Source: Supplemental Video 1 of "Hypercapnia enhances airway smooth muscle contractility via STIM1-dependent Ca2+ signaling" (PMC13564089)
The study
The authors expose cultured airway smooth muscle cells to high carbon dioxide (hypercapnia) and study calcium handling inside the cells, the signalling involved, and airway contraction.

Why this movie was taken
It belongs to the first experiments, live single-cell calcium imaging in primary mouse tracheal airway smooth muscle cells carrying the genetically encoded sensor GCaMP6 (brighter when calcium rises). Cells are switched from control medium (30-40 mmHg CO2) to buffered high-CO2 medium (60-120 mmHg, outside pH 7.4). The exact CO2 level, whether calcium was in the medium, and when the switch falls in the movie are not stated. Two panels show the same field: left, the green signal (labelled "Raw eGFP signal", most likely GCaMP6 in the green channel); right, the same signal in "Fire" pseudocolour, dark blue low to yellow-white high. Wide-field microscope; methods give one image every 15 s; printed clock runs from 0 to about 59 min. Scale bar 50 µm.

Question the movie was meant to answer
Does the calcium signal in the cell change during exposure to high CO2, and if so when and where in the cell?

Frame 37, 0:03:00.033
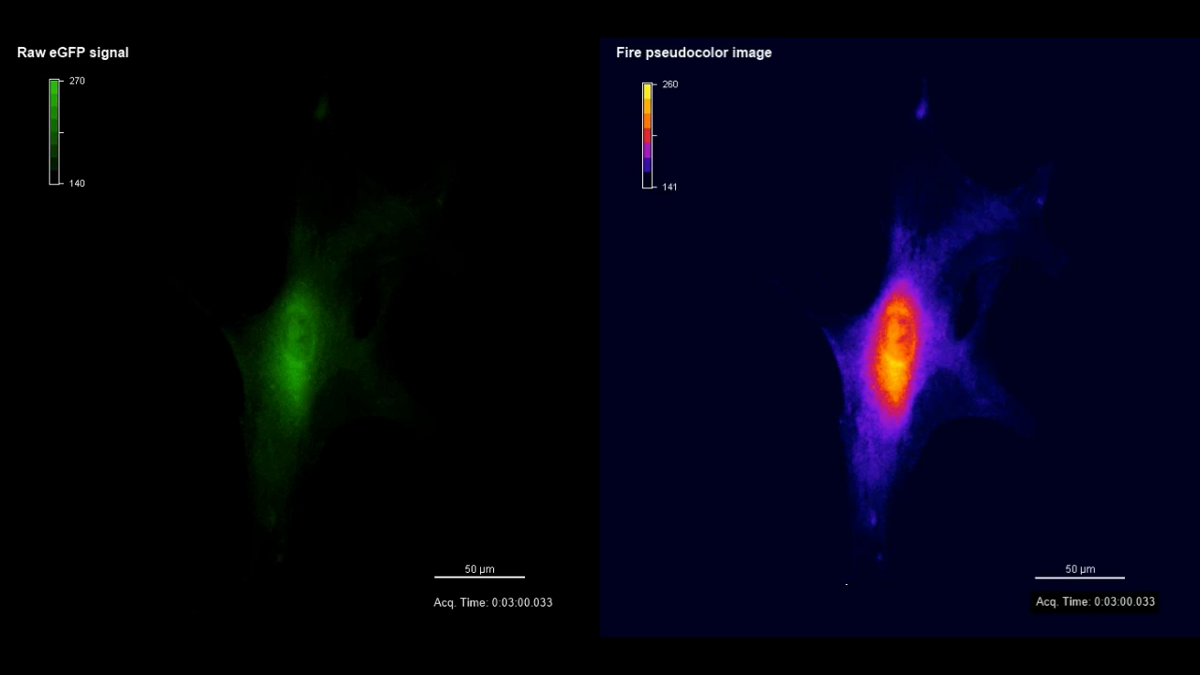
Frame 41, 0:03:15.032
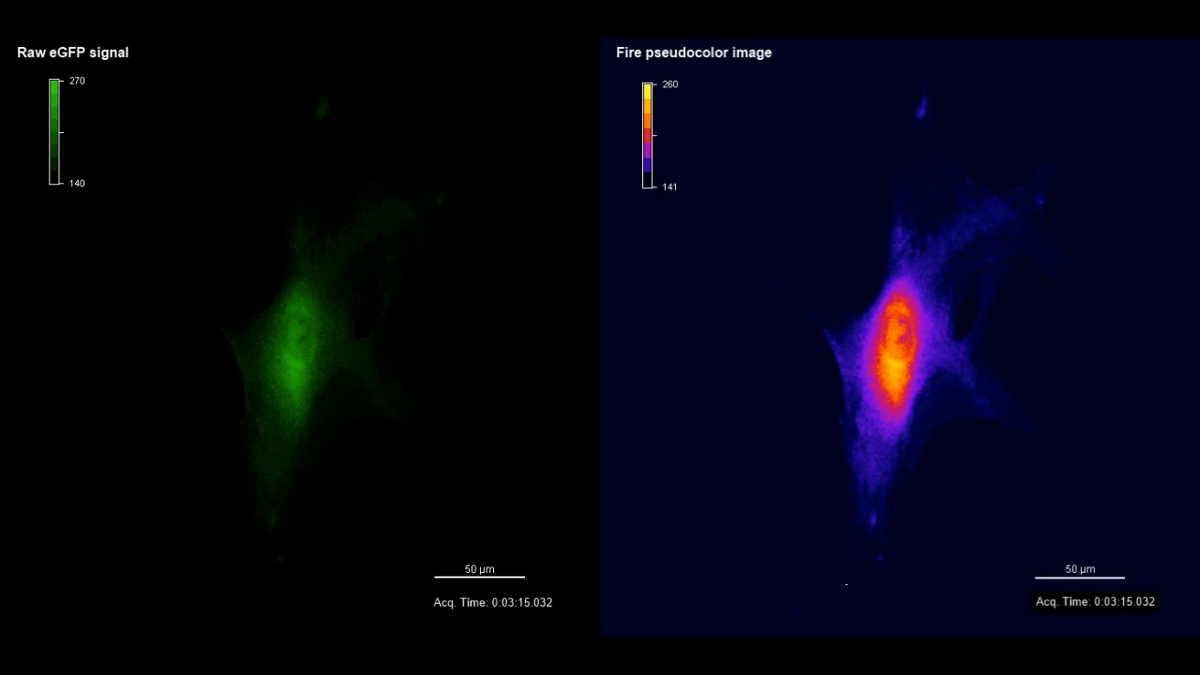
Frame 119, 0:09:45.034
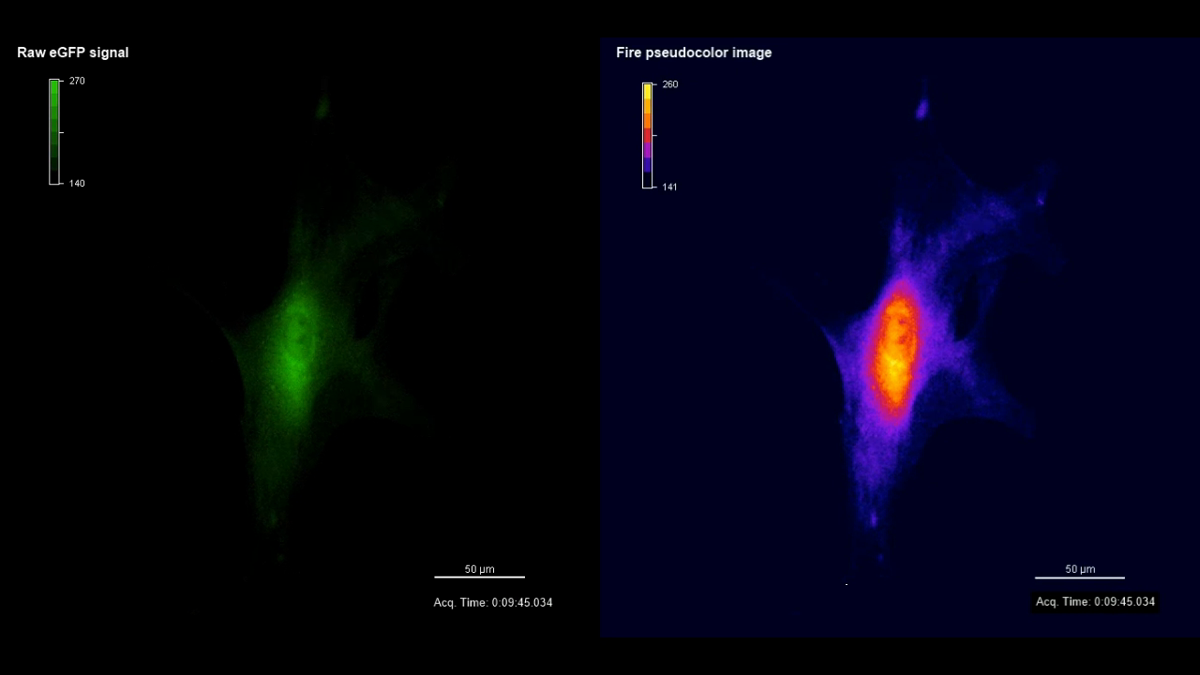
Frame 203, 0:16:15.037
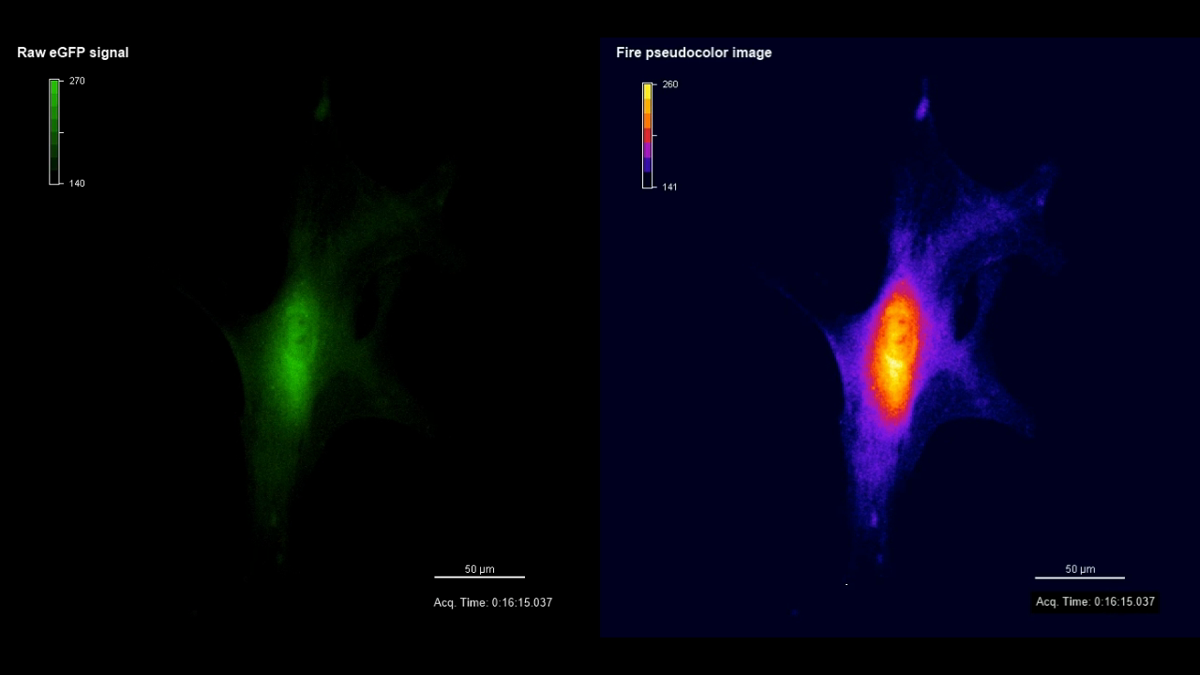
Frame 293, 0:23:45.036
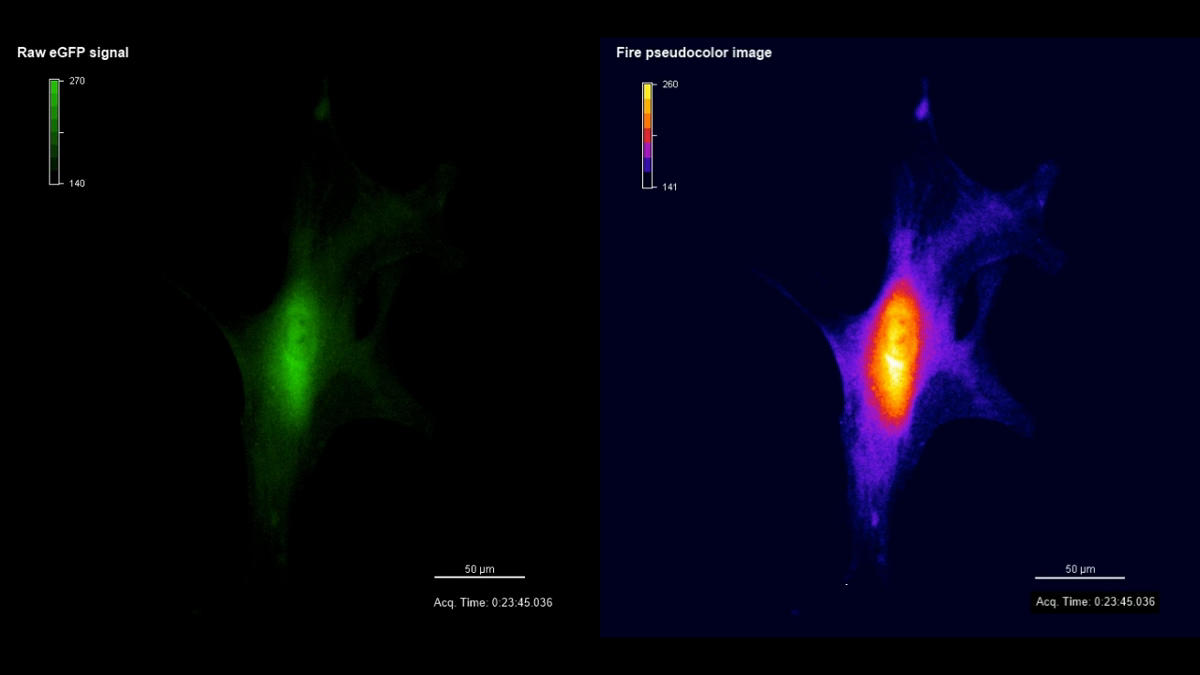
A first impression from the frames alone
Recovery runs through the old baseline without stopping, as one continuous climb. Seen: from the low at about 4:30 the cell brightens to about a quarter above its start by 28 to 29 min. The climb slows but shows no plateau at the starting level, and centre and processes gain in similar proportion. Inference: a system that only repaired an acid load should settle near its old level. Either two processes overlap (pH recovery, then a calcium rise), or one process began at or before the dip and was masked by it. A rise lasting about 25 min without pulses differs from the brief release events usual in agonist-stimulated airway smooth muscle, and suggests a shifted leak-entry-pump balance.

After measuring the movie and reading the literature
Calcium signal climbs past its starting level
In the one airway muscle cell filmed, high carbon dioxide first dims the calcium sensor, then the signal climbs back and passes its starting level without stopping there, a curve the source paper already plots and attributes to calcium released from stores and then entering from outside.

First, what the movie cannot decide. It shows one cell, with no control movie, no stated CO2 level or calcium, and no reference dye. Fitting one against two processes to its recovery gives no preference once autocorrelation is counted. Cause and mechanism are therefore untested here and come only from the paper's plots.

What is seen: in this 1 of 1 cell the sensor is flat for about 2.3 min, falls to 0.69 of start at 4.5 min, regains its start at 15.5 min and reaches 1.22 at 28.5 min. All 34 of 34 measurable blocks dip and overshoot. While the whole-cell signal lies within 5% of its old level, 0 of 22 two-minute windows are flat, yet the same measure finds a plateau at 29-34 min. Against the reader's wording: the climb slows at about 12 min, just below baseline, and rises again after 34 min; the dim right process is too noisy to test; dim processes gain more than the centre. The file also plays two clock times twice at the crossing.

The curve is in the paper. Supplemental Figure 2C plots the mean of three replicates: a dip near 4 min, then a climb through zero to about +0.3 at 30 min, with EGFP flat. The text calls it triphasic: acid-associated decline, InsP3-receptor release, store-operated entry. Without external calcium the recovery remains but the large overshoot does not; with 2-APB the recovery is lost; BTP-2 and Stim1 or Orai1 knockdown inhibit the calcium entry. The reader's overlap of processes is thus supported by the paper, not by this trace. A change in pumps was not tested in what I read.

The reader's premise, that pH repair should return the signal to its old level, is unsafe. Mean pHi overshoots to about 7.5 at 30 min, with wide errors. From published GCaMP6m pKa values I calculate that the reported pH changes alone could give a 19-49% dip and a 4-33% overshoot, while EGFP would barely move. Flat EGFP does not exclude this. The small calcium-free overshoot limits it. This is inference from a related sensor variant.

One reading stays open: 2-APB deepens the fall from its start, so release may begin under the dip. But ryanodine also deepens it, and the 2-APB depth matches persistent acidosis, so I rate it 12%. Nearest paper opened: the source itself. Figure 1 could not be opened. The finding is real, but already reported.

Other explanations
1. pH acting directly on the sensor: sole cause about 12%; contributor about 60%. For: mean pHi falls to 7.1-7.25 at 5 min and overshoots to about 7.48-7.53 at 30 min, with wide error bars. Published GCaMP6m pKa values are 8.68 (calcium-free) and 6.9-7.1 (saturated). My calculation with 8.7 and 6.9 gives -19 to -49% at pH 7.1 and +4 to +33% at 7.48-7.53, covering this dip and the 28-min overshoot; EGFP (assumed pKa 6) would change about -4% and +1%. Flat EGFP is therefore a weak control. Against: calcium-free overshoot is only about +0.05; entry inhibitors act on the late phase; at about 120 mmHg mean pHi is near 7.4 at 60 min while this cell stays 33-60% up (its CO2 level unstated). GCaMP6s, used here, may differ from GCaMP6m.
2. Alkaline overshoot inhibits SERCA and opens store-operated entry: about 8%. For: PMC3288054 and the pHi means. Against: that release was insensitive to InsP3-receptor blockers; the overshoot is within error.
3. Focus, shape or lamp drift as main cause: about 5%. Against: flat baseline, EGFP drifts slightly down, near-proportional gain in bright regions. For a late contribution: wider profile, changed texture and extra peripheral gain after 40 min.
4. One slow process only: about 10%. For: one exponential fits 4.6-29 min equally well once autocorrelation is counted. Against: it misses the 12-min slowing and second rise; the calcium-free and 2-APB plots separate phases.

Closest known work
Nearest: PMC13564089 (opened; the source). Same curve, cells and treatment, and most of the tests the reader asked for. What is left as new: nothing in the main finding; only the EGFP-control caveat and the replayed clock times, both minor.
PMC7898145 (opened in passages): same group's review; CO2 raises calcium-calpain signalling in airway smooth muscle independently of external pH; acid lowers and alkalosis raises calcium. No minute-scale dip and overshoot in the passages read.
PMC3288054 (opened in passages): pHi rise inhibits SERCA, empties stores, opens Orai1/Stim1 entry; different stimulus and cells (includes HeLa), no InsP3-receptor dependence.
PMC5300113 (opened in passages): GCaMP6m pKa values near physiological pH; no CO2.
PMC8660884 (opened in passages): jGCaMP7c is pH-sensitive in the biological range.
PMC3723852 (opening only, from search): model of store-operated entry in airway smooth muscle, agonist-driven.

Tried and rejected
One- versus two-component fit: simple BIC favoured two; with autocorrelation there is no preference (BIC -932, -936, -934), so it is dropped as evidence. (A BIC with effective sample size is not comparable between models, since that size differs.) 
First clock crops missed the text; repeated correctly; interpolated time replaced by exact clock. Pause at baseline: not found in 4 of 4 bright zones; untestable in the dim right process. Replayed images could not be proved identical from pixels (differences 0.55 and 0.48 vs ordinary 0.64-0.69); the clock is the evidence. Saturation and gross drift rejected. Fire inversion is approximate (nearest-colour residual 24), used only for shape.

